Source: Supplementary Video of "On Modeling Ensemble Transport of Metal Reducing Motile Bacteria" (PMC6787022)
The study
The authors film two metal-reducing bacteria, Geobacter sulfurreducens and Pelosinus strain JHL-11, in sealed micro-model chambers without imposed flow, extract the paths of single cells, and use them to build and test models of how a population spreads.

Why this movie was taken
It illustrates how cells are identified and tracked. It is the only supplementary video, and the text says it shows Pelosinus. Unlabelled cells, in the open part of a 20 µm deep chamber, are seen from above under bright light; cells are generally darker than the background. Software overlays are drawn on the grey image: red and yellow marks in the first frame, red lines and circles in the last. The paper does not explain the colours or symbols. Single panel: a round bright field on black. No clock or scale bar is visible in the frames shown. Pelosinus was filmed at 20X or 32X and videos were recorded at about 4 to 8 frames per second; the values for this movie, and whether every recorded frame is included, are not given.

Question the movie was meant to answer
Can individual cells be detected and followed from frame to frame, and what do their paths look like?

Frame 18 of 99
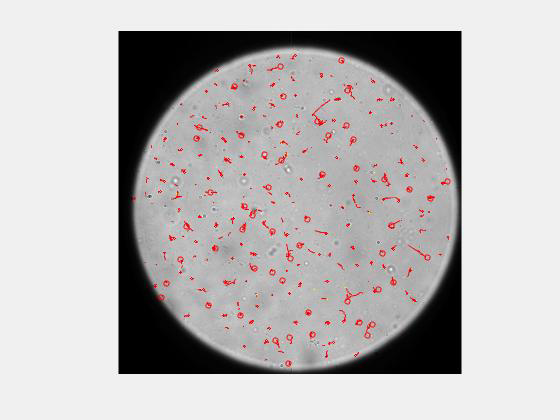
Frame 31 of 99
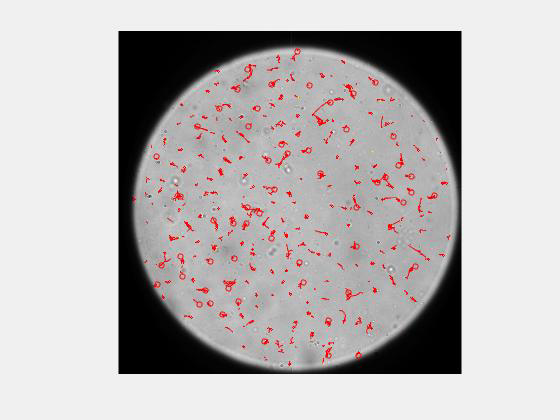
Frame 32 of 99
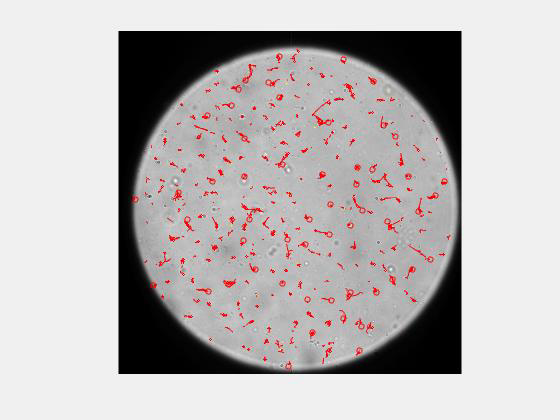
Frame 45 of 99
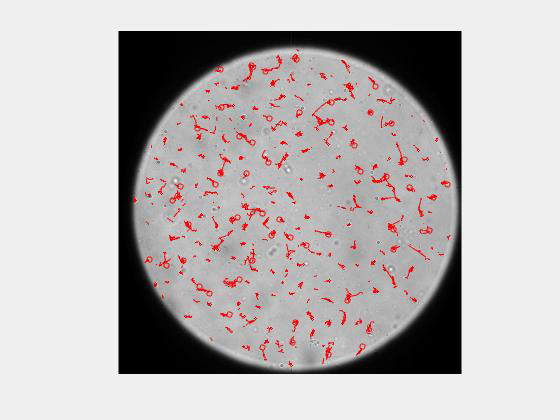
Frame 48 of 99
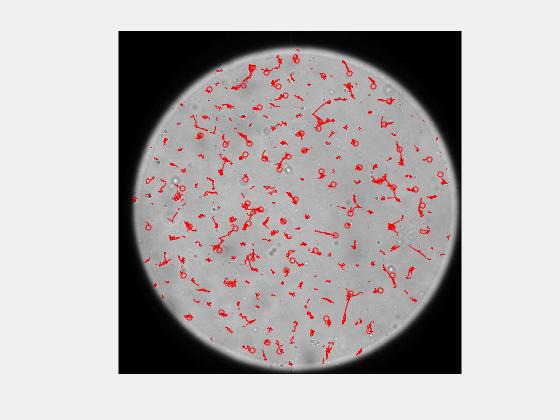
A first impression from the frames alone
Path segments seem to disappear at a common age near 40 frames, suggesting a rolling history rather than rejected matches. My notes read vanishing paths as discarded matches. Comparing when segments appear with when they vanish suggests a simpler rule. The lower-right link appears at 45-46 and goes at 84-85. The upper-right path is long by 34 and is broken at 73. The base of the upper curve is drawn by about 9 and shows a gap at 49. The curve itself forms mostly at 14-18, and an oblique path in the upper half, probably this one, loses half its length at 57-58. The inner part of the straight path right of centre is drawn by about 18 and is gone by 61. The central path made at 61-63 is still present at 99, which is under 40 frames later. Overlay density also stops rising clearly after about frame 45. If the software draws only about the last 40 frames, erasure says nothing about wrong identity, and one strand of my case for false links weakens. The links that end on older marks, and the paths carrying two circles at once, would still support joined neighbours. The one-frame loss of a left-of-centre link at 49 and the partial return of the upper-right path do not fit a pure timer.

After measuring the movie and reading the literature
Drawn cell trails expire after 44 frames
The red trails drawn on this bacteria movie appear to show only about the last 44 frames of each path, so a vanishing trail by itself does not mean that the cell or its tracking was lost.

First, the limits. The paper has no second movie and no public code, so the cause cannot be tested directly, and 18 clean trail pieces ended before 44 frames, 11 of them at 28-34, without an explanation.

The movie shows Pelosinus cells with software trails on top. The first reader suspected that trails vanish on a timer and not because a match was rejected. The pixels support this, with the number corrected to 44 frames.

I followed the red overlay through all 99 frames. Trail pixels rarely disappear between ages 36 and 43. At age 44 the rate jumps severalfold to tenfold for one frame. The peak stays at 44 for segments drawn in frames 6-15 up to 46-54, so it follows age and not a moment such as the dimming at frames 48-63. Births in frames 1-5 do not show it. With only clean on-and-off steps, 49 of 107 long lifetimes equal 44, in 28 places; shuffled death times never gave more than 9.

Many marks last far longer: 309 clean pieces outlived 45 frames or had no clean end. If nearly idle cells redraw the same spot, none should stay red beyond the window without a circle nearby. None did: 0 of 309. Over the whole image, circle-free red falls from 29 pixels at 43 frames to none at 50, while rotated circle positions leave hundreds of longer runs. The clock seems to count frames and not detections, since pieces dying at 44 had 2 to 34 nearby circle frames.

Single paths agree in the main. The upper curve is eaten from its old end between frames 49 and 60. The upper-right path returns because new circles run over it. The lower-right link, drawn at 46, loses its lower end at 85, somewhat early. The one-frame loss at 49 was not identified.

That the cause is a plotting window is inference. The text and all eight figures say nothing of it. Showing only local tracks in a movie is ordinary elsewhere.

The consequence is small. A trail that vanishes on this clock says nothing about wrong links, and trail length on screen is not track length: the paper reports waits over 200 s, while 44 frames is 5.5-11 s if every frame is shown. Whether neighbours were joined into one path was not tested. There is no biological finding, only a caution for reading the movie.

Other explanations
(a) Erasure marks rejected or lost tracks. About 0.03 as the main cause; as a minority cause open. For: 18 clean blocks ended at 20-43 frames, 11 at 28-34. Against: one shared age across 25 birth frames and the upper curve going old end first. No cluster of three or more clean blocks vanished together early, but this is weak, because only one such cluster was found at age 43-45 either.
(b) Chance or selection by the first reader. Under 0.01: 49 observed at age 44 against at most 9 in 5,000 shuffles.
(c) Compression, brightness or repeated-frame artefact. Under 0.01: the dimming lies at frames 48-63 and no frames repeat, while the peak holds for births from 6-15 to 46-54. Colour is stored in 2x2 blocks, so raw pixel counts are inflated about fourfold; block and place counts correct this.
(d) A window of stored detections rather than frames: a variant within the best explanation, about 0.05. Against: 2 to 34 nearby circle frames at the same age.

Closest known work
Nearest opened: PMC7670479 (TrackMate with StarDist; passages). Its movies show 'Local tracks' while its figure shows full tracks. Same: the movie display shows less than the whole track. Different: other software and cells; no window length in the passages read.
PMC5760724 (HybTrack, a MATLAB tracker; passages): frame-by-frame detection and linking; no rolling trail in the passages read.
PMC6787022 (source; passages): no trail setting.
MATLAB examples that plot only the last N positions are recalled from memory and were not checked. What is left as new is only the value, 44 frames, for this one movie.

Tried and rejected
Raw per-pixel lifetimes are dominated by circles and colour noise at ages 1-12, so hazard by age and clean steps were used. A strict isolation filter (any off-to-on pixel within 2 px) left 49 complete pixels, 27 of them at ages 29-30 and none at 44; taken alone this goes against the 44 peak, but it is few blocks and noise-sensitive, and pixels come in fours. Limiting redraw by redness increase left 12-41 blocks: 44 becomes the commonest age in the larger sets, with a few long survivors, which the circle test then explained. A 4 px circle radius leaves 25 pixels past 50 frames, 5 px leaves 4, 6-7 px leave none. The circle detector was not checked against hand marks. Rotated circles show that long runs can be seen; they are not a strict null for an unlimited history.

